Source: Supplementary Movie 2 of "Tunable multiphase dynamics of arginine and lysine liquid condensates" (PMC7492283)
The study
The authors make liquid droplets in a test system without cells, by mixing positively charged chains of a single amino acid (poly-L-lysine, polyK, or poly-L-arginine, polyR) with uridine nucleotides or poly-uridine RNA. They compare the material properties of the droplets and ask how the two polymers behave when both are present.

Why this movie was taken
It belongs to a set testing the order in which the components are added. Droplets of polyR (50 residues) and UTP are formed first, then polyK is added while filming. The UTP concentration here is 1.5 mM, the lowest of four tested; at the polymer concentration generally used (6 mM monomer) this is enough to charge-match only one of the two polymers. PolyR carries Dylight594, shown in false-colour magenta/purple; polyK carries FITC, shown in green. Single merged view, spinning-disk confocal fluorescence. The printed clock runs from 0 to 298 s, about 1 s per frame. Scale bar 20 µm.

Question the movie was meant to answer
What happens to the polyR droplets, and where does the polyK signal go, after polyK is added at this UTP concentration?

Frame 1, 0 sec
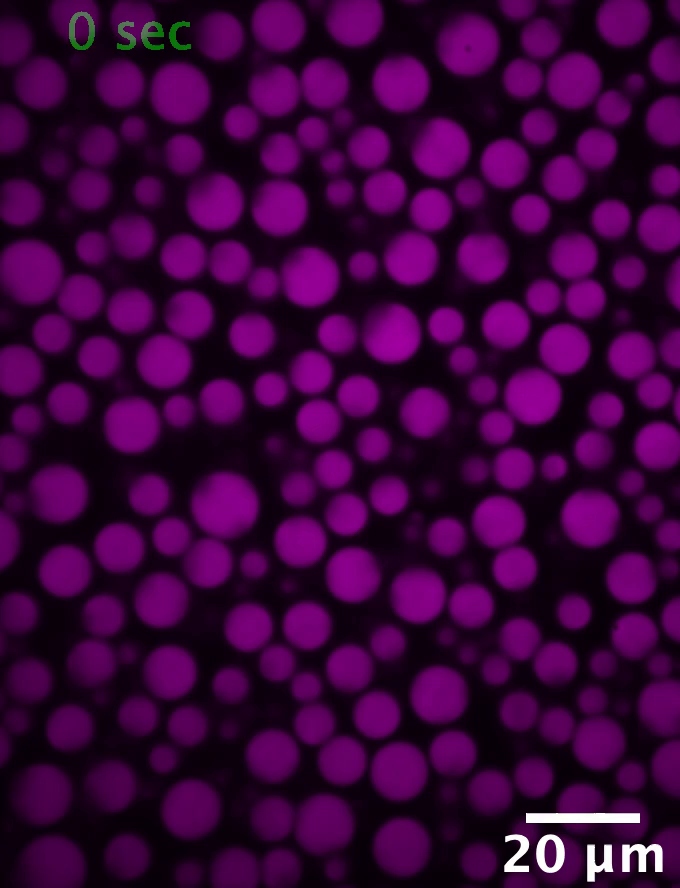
PolyR chains and UTP have already condensed here into liquid droplets by complex coacervation. Each arginine side chain carries one positive charge and each UTP about four negative charges near neutral pH, so the two bind through many weak, reversible contacts, and releasing their small counterions helps drive the separation. Arginine's flat guanidinium group can also hydrogen-bond to phosphates and stack on uracil, which is thought to be why polyR usually holds nucleotides more tightly than polyK does, in more viscous droplets.

The experiment probes competition. At roughly four charges each, 1.5 mM UTP supplies about 6 mM negative charge, which balances 6 mM arginine and leaves little for an equal dose of lysine. Added polyK must therefore take UTP from polyR, share it inside the droplets, or remain largely in solution.

At 0 s the system is in its starting state. Dylight-polyR fills round, separate droplets, mostly about 4–12 µm across, evenly inside each, while the solution between them is nearly dark, so most labelled polyR is in the dense phase. The round outlines fit a liquid shaped by surface tension; the faint, blurred droplets probably lie outside the focal plane. No FITC-polyK is detectable in the droplets or solution.

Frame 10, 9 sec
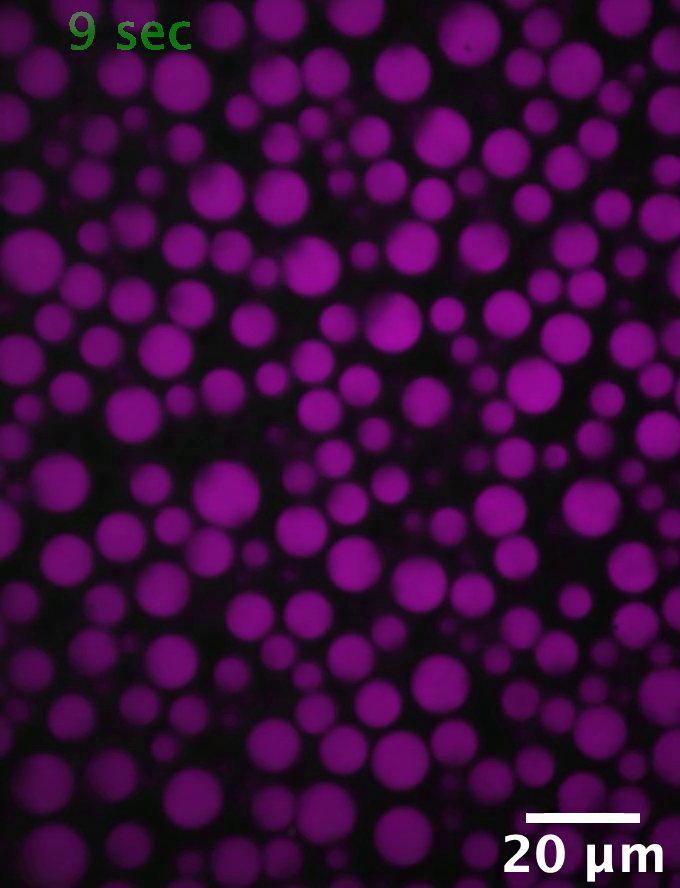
FITC-polyK has probably just reached the droplets: at 9 s the solution between them, nearly black until 8 s, gains a faint and fairly even haze. The signal is weak and present in only this one frame, so stray light or a change in background can't yet be ruled out. If it is polyK, it is arriving in the dilute phase, with no bright rim or filling of the droplets to show that it is binding UTP there.

The polyR droplets have not yet responded. The same droplets keep their sizes, round outlines and even Dylight-polyR filling, with no fusion or dissolution. The whole population shifts together by a micrometre or two, and the brief dimming of small droplets near 6 s reverses by 8 s, so this is probably a focus disturbance from the addition rather than loss of polyR. Any exchange of UTP between the two polymers is not yet detectable.

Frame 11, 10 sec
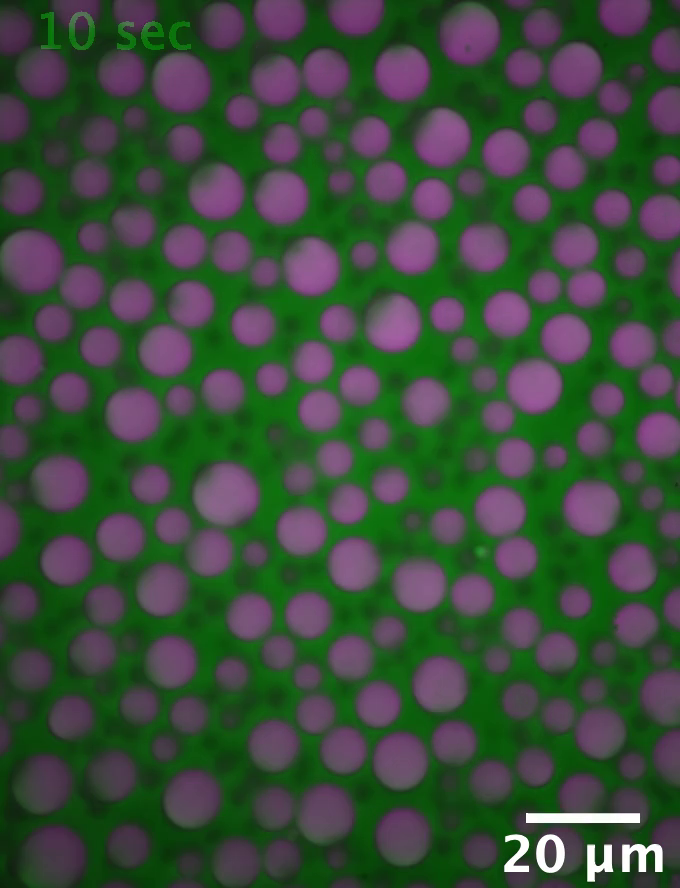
FITC-polyK now floods the dilute phase, which confirms that the 9 s haze was its arrival. It brightens between droplets across the whole field within about a second. Diffusion alone would probably take tens of seconds over this distance, so flow from the addition must have delivered it.

The polyR droplets persist with the same sizes, positions and round outlines, so polyK has not yet visibly stripped away their UTP. Their interiors now carry FITC signal, a little weaker than the solution: about nine-tenths of it at the centre of large droplets, about eight-tenths in small ones, with the edges of the large ones dimmer than their centres. Slow entry should start as a bright rim and lag in large droplets. Haze from polyK just above and below should be weakest over the thick centre of a large droplet. Neither fits, so the dense droplets probably bend light from the solution into their images, or polyK enters very fast. Small, out-of-focus droplets appear as dark shadows, which argues against strong enrichment.

One bright FITC speck near a droplet could be a polyK–UTP condensate or an aggregate; a single frame cannot tell.

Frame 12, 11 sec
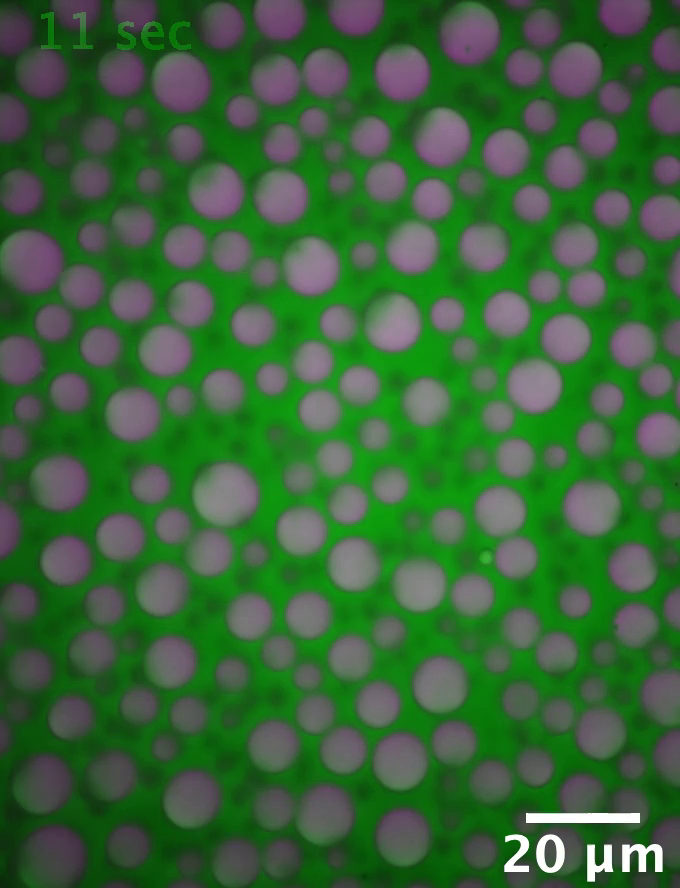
FITC-polyK is still being delivered to the dilute phase, where its signal rises clearly again within one second, while the polyR droplets stay in place as a separate phase. They keep their sizes, round outlines and strong Dylight-polyR signal, so any loss of UTP to polyK is still too small to dissolve or visibly shrink them.

FITC signal over the droplets also rises, roughly in step with the solution, but stays below it. The largest droplets remain closest to the solution's brightness and the smallest lowest, with no inward-moving front. Slow diffusion into the droplets would give the opposite size order, so this signal cannot be read simply as polyK soaking in; light bent through the droplets or scattered from the solution probably contributes, although rapid entry of some polyK cannot be excluded. Enrichment inside them is not evident.

The FITC speck has persisted and now looks like a sharper, round body about 2 µm across, brighter than the surrounding solution, which probably makes it a polyK-rich condensate, though an aggregate is still possible. It remains beside a polyR droplet without visibly fusing.

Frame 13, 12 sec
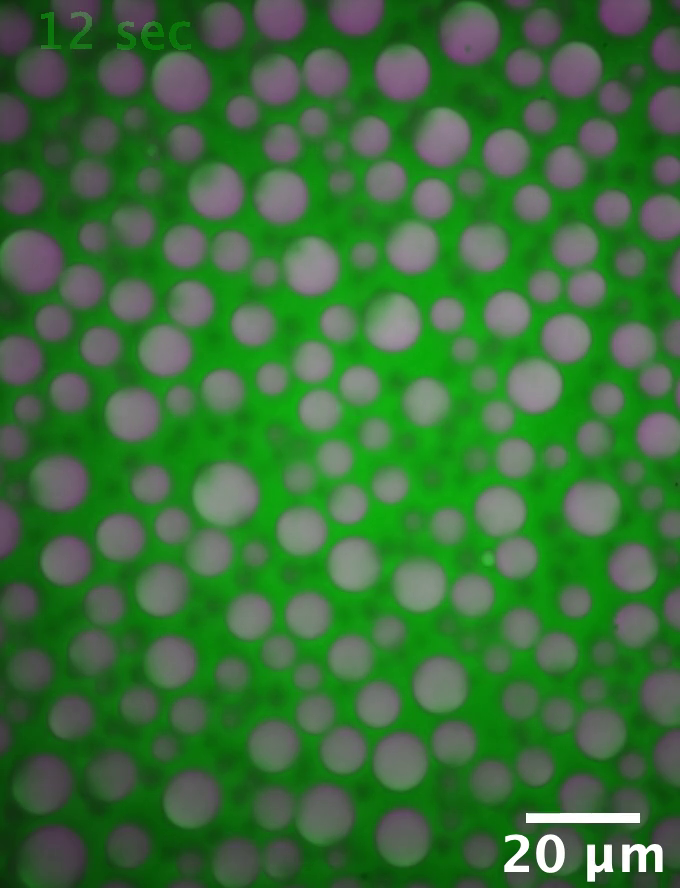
PolyK delivery appears to be slowing: the FITC-polyK signal in the dilute phase rises only modestly over this second, compared with its jump at 10 s. FITC signal over the polyR droplets rises too, perhaps slightly more than in the solution, so their mixed signal becomes more balanced between Dylight-polyR and FITC. That modestly favours some polyK entering, but the droplets still hold less signal than their surroundings.

The timing argues against attributing all of it to uptake. A polymer crossing a viscous droplet should take longer in larger ones, because diffusion time grows with the square of the radius, yet large and small droplets brighten together, without a bright rim or advancing front. Light from polyK above and below therefore probably still contributes.

The polyR droplets keep their sizes and outlines, so no UTP loss large enough to dissolve them is visible. The small FITC-rich body persists beside its neighbour, slightly displaced and not visibly fused.

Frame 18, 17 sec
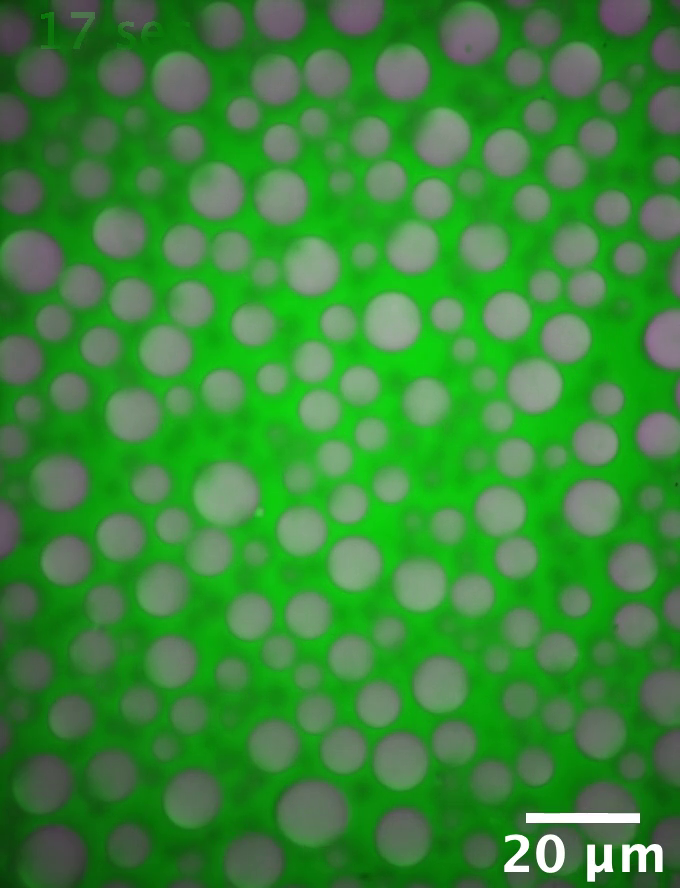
PolyK now transiently gathers around some small polyR droplets. Bright FITC-polyK rims appear on them by 13 s, peak near 14 s and largely vanish by 16 s. PolyK may briefly condense there with UTP supplied by the droplet, then dissolve or mix away as more polyK arrives, although a brief focus change affecting these blurred droplets could also contribute. Larger droplets lack complete rims. FITC over them still rises, but more slowly than in the solution, so they fall from almost level with it to about nine-tenths; this gives no evidence of steady uptake.

The polyR droplets remain liquid. At least six mergers occur between 13 and 17 s, and one toward the upper left rounds up within about two seconds as surface tension outpaces viscous resistance. Near the right edge, a small droplet wearing a FITC rim at 14 s joins its larger neighbour at 15 s, which could carry polyK-rich surface material inside. Flow or altered surface charge probably promoted these contacts. Unmerged droplets keep their size, so polyK has not visibly dissolved them.

The earlier FITC speck was not lasting: it has left its original neighbour, and similar specks come and go elsewhere.

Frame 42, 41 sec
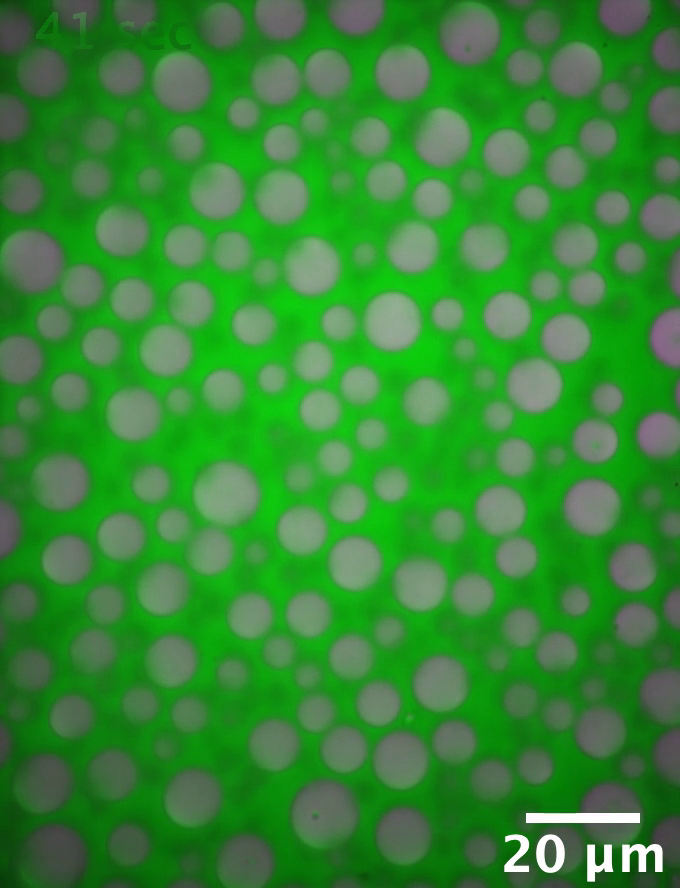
The mixture has settled into a near-steady state, with polyR and UTP still condensed and most FITC-polyK left in the dilute phase. Over these 24 s the droplets keep their round outlines and the large ones their size, with only slight drift of a few and no clear new fusions, so the earlier burst of coalescence was probably tied to the mixing. The smallest look slightly smaller, which a small focus change would explain. UTP is small and should exchange within seconds. The droplets' survival therefore suggests that polyR outcompetes polyK for this scarce nucleotide, though slower redistribution remains possible.

PolyK delivery ends in this interval: FITC in the solution peaks near 25 s and is about a tenth dimmer by 41 s, through bleaching or spreading. FITC over the droplets follows it at a constant fraction, a little under nine-tenths, in large and small droplets alike and at the edges as well as the centre of the field. That constancy argues against ongoing uptake. No rims reappear.

Small FITC-rich spots appear within two droplets formed by the recent mergers: one near the bottom by about 20 s and one near the right edge by about 25 s, both poor in Dylight-polyR. They could be polyK-rich inclusions trapped during fusion, or aggregates on the surface. Other specks still come and go.

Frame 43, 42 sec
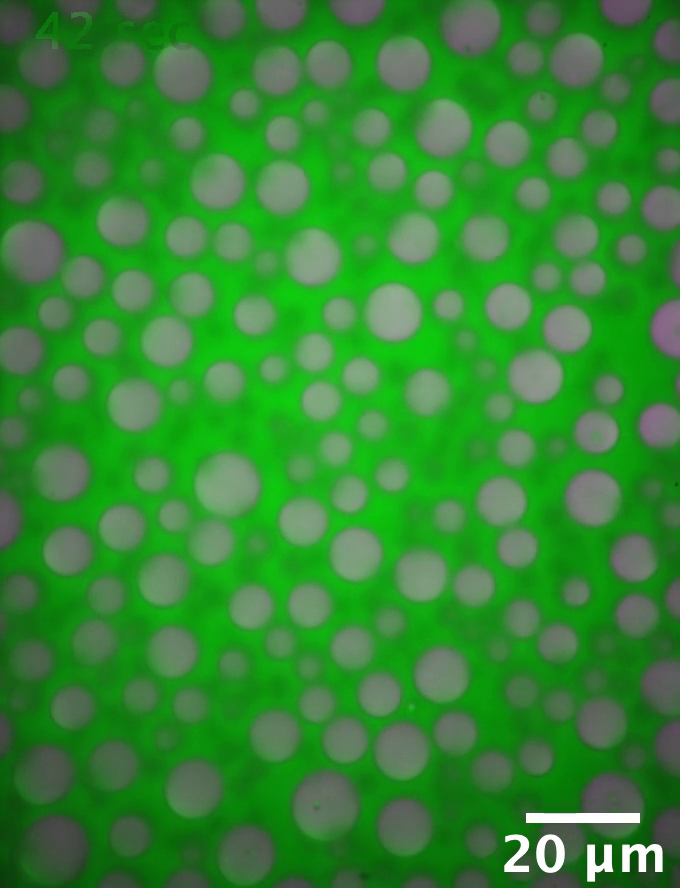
The polyR–UTP droplets and the polyK-rich solution show no new response in this second, so the near-steady state continues. The droplets all move together by about 1.5 µm, keeping their spacing, sizes and round outlines, and none fuse. Flow would probably carry small suspended droplets further than large settled ones, so this looks like movement of the sample. The faintest droplets blur a little more, which fits a slight focus change rather than loss of polyR.

FITC-polyK remains brighter in the dilute phase than over the droplets, with no rims, so neither marked uptake nor a polyK takeover of UTP is evident. Its brighter central zone stays put while the droplets move, so it probably reflects uneven illumination rather than a polyK gradient.

The small FITC-rich spot near the right edge travels with its droplet and now looks faintly ring-like. That supports physical association, but cannot separate an inclusion from something stuck to the surface.

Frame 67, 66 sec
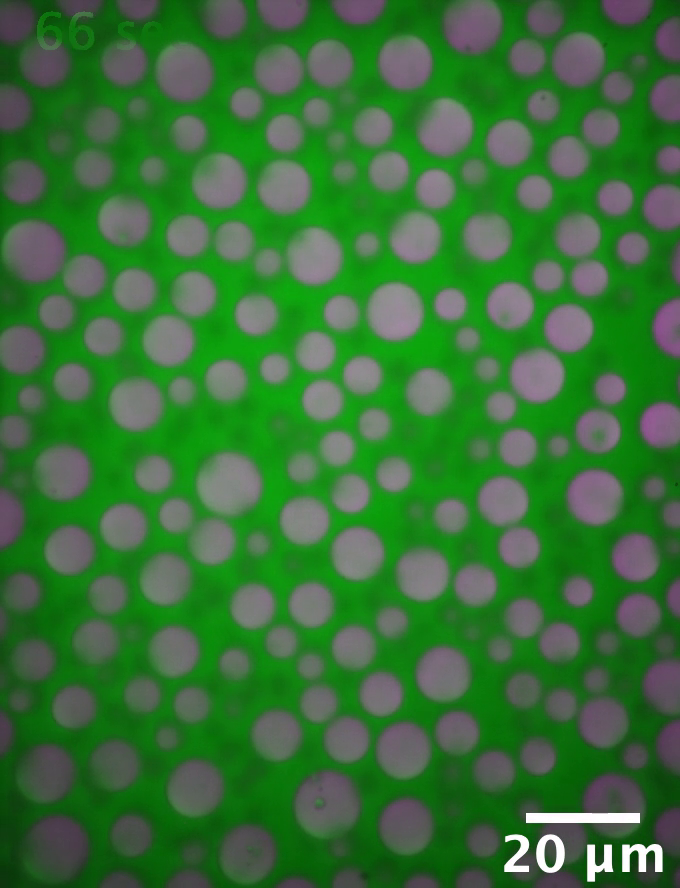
The polyR droplets are now probably developing small internal pockets of a second phase. The FITC spot in the droplet near the right edge has grown from a faint ring to a round, polyR-poor body about 2 µm across, and the one in the large bottom droplet has enlarged and gained companions. Both droplets formed by fusion at 15–17 s, and similar spots appear in a few others. Growth argues against my earlier aggregate reading. If polyK draws off some UTP, or solvent and polyK enter, the droplet's charge balance shifts and dilute phase could separate inside faster than it can escape; polyK-rich material trapped at fusion could be the seed. PolyK–UTP inclusions, or dents in the droplet surface, remain possible.

Droplet sizes and outlines otherwise hold, without clear fusion. FITC falls gradually in the solution and over the droplets together, continuing the decline that began near 25 s and leaving droplets relatively richer in Dylight-polyR. FITC bleaching or spreading of polyK could explain this; the parallel fall gives no sign of uptake. Faint droplets sharpen, probably through settling or focus.

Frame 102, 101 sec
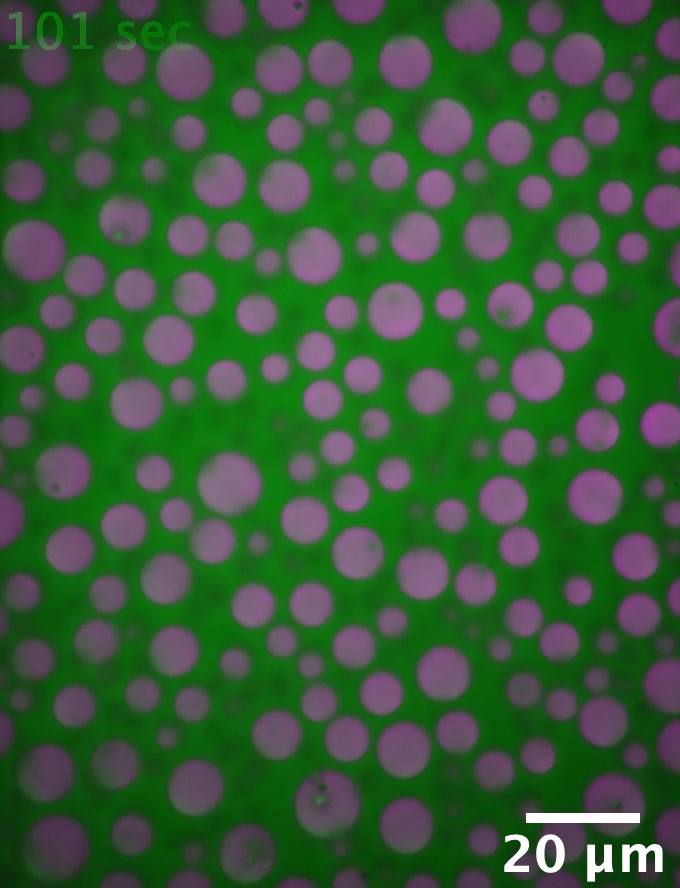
Internal pockets keep forming in the polyR droplets, and at least one has gone. The polyR-poor body in the droplet near the right edge persists to about 84 s but is gone by 89 s, leaving a faint patch near the margin. It probably drifted to the surface and merged with the outer solution, or else left the focal plane. That favours a fluid vacuole over a fixed aggregate. Similar spots appear or grow in several other droplets, often near their margins, as expected if phase separation starts where polyK and salt enter and UTP can leave. Many have a FITC-bright side and a FITC-dark side, as expected if a pocket of lower refractive index bends light inside a denser droplet. FITC brightness alone therefore cannot say whether a pocket holds polyK-rich liquid or mostly solvent; the loss of Dylight-polyR is the firmer sign.

The droplets do not fuse, and those without pockets are only about 2–3% narrower than at 66 s, so any internal rearrangement leaves the polyR phase largely intact. FITC continues to fall gradually inside and outside together, most simply through bleaching, so the stronger relative Dylight-polyR signal does not demonstrate polyK expulsion.

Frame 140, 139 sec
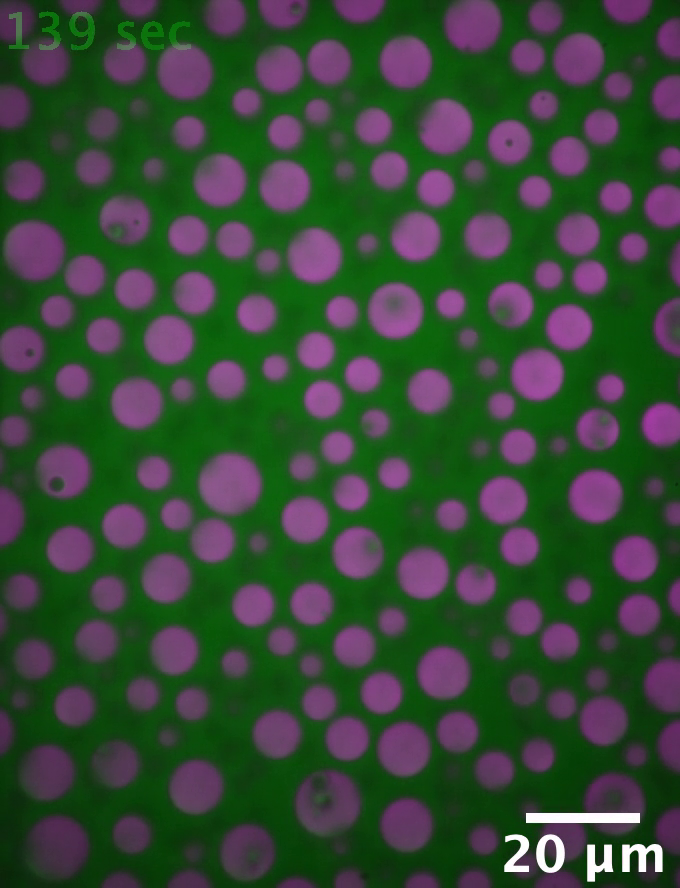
The polyR droplets are coarsening inside: the pockets grow and new ones appear, while the droplets do not fuse and begin to shrink slightly. A pocket near the lower edge of a droplet at the far left roughly doubles in diameter, from about 1.5 to 3 µm, and a pinpoint in a previously uniform droplet near the upper right becomes a distinct round spot. In the large droplet near the bottom, a cluster of small spots gives way to fewer, bigger round pockets, probably by merging or ripening. Roundness and steady growth support fluid vacuoles fed by solvent from the surrounding polyR phase.

Pocket-free droplets lose about 2% of their diameter if large and about 4% if near 8 µm. Their edges stay sharp and Dylight-polyR inside brightens slightly, so this is probably real loss of water, UTP or polymer, more than a focus change.

FITC varies across single pockets: the far-left one is darker than its droplet on one side and about as bright as the outside solution on the other. Bending of light by the pocket probably causes this, so its polyK content stays unknown. FITC keeps dimming inside and out, still consistent with bleaching.

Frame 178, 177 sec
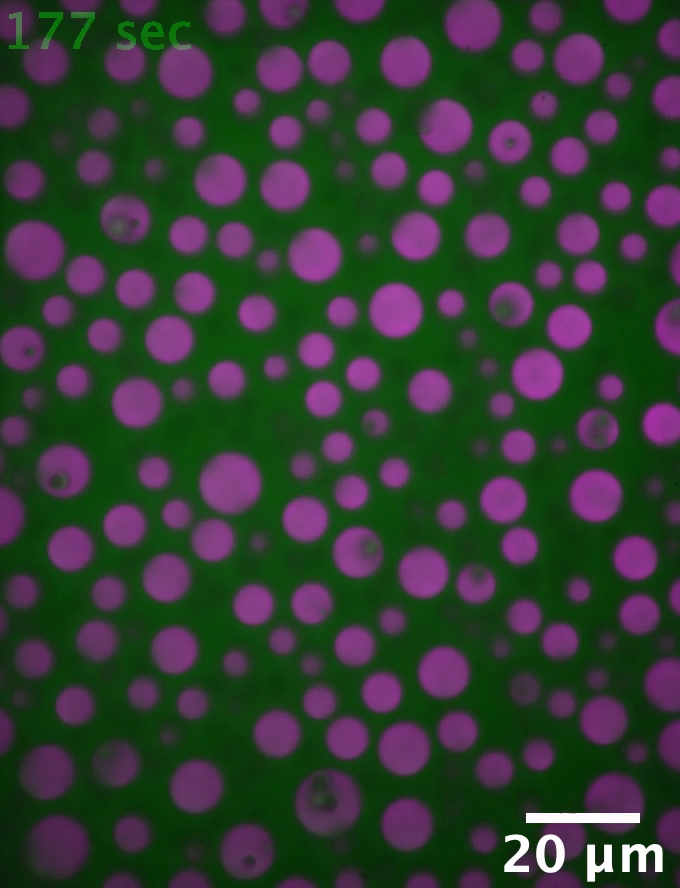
The polyR droplets are now both growing and losing internal pockets, while the droplets themselves slowly shrink and none fuse. A blurred, polyR-poor patch in the large droplet just above centre lasts to 152 s but is gone by 155 s, leaving even Dylight-polyR and a droplet about 2% narrower. Such an abrupt loss after slow change fits a vacuole reaching the surface and emptying into the dilute phase, as pockets in DNA liquid droplets do (PMC10275875), although it could have moved out of focus. Near the bottom, another droplet's diffuse patch becomes a sharp dark pocket by 177 s, probably by merging or by moving into focus.

Pocket-free droplets lose a further 2–4% of their diameter while staying sharp, so some water, UTP or polymer is probably leaving even where no vacuole forms.

Several dark pockets now have paler centres with dark rims, including the growing one at the far left. Polymer may be entering or recondensing inside, but light bent by the pocket or movement in depth would produce the same ring, so their contents remain open.

FITC keeps falling everywhere, and polyK still shows no enrichment inside the polyR phase.

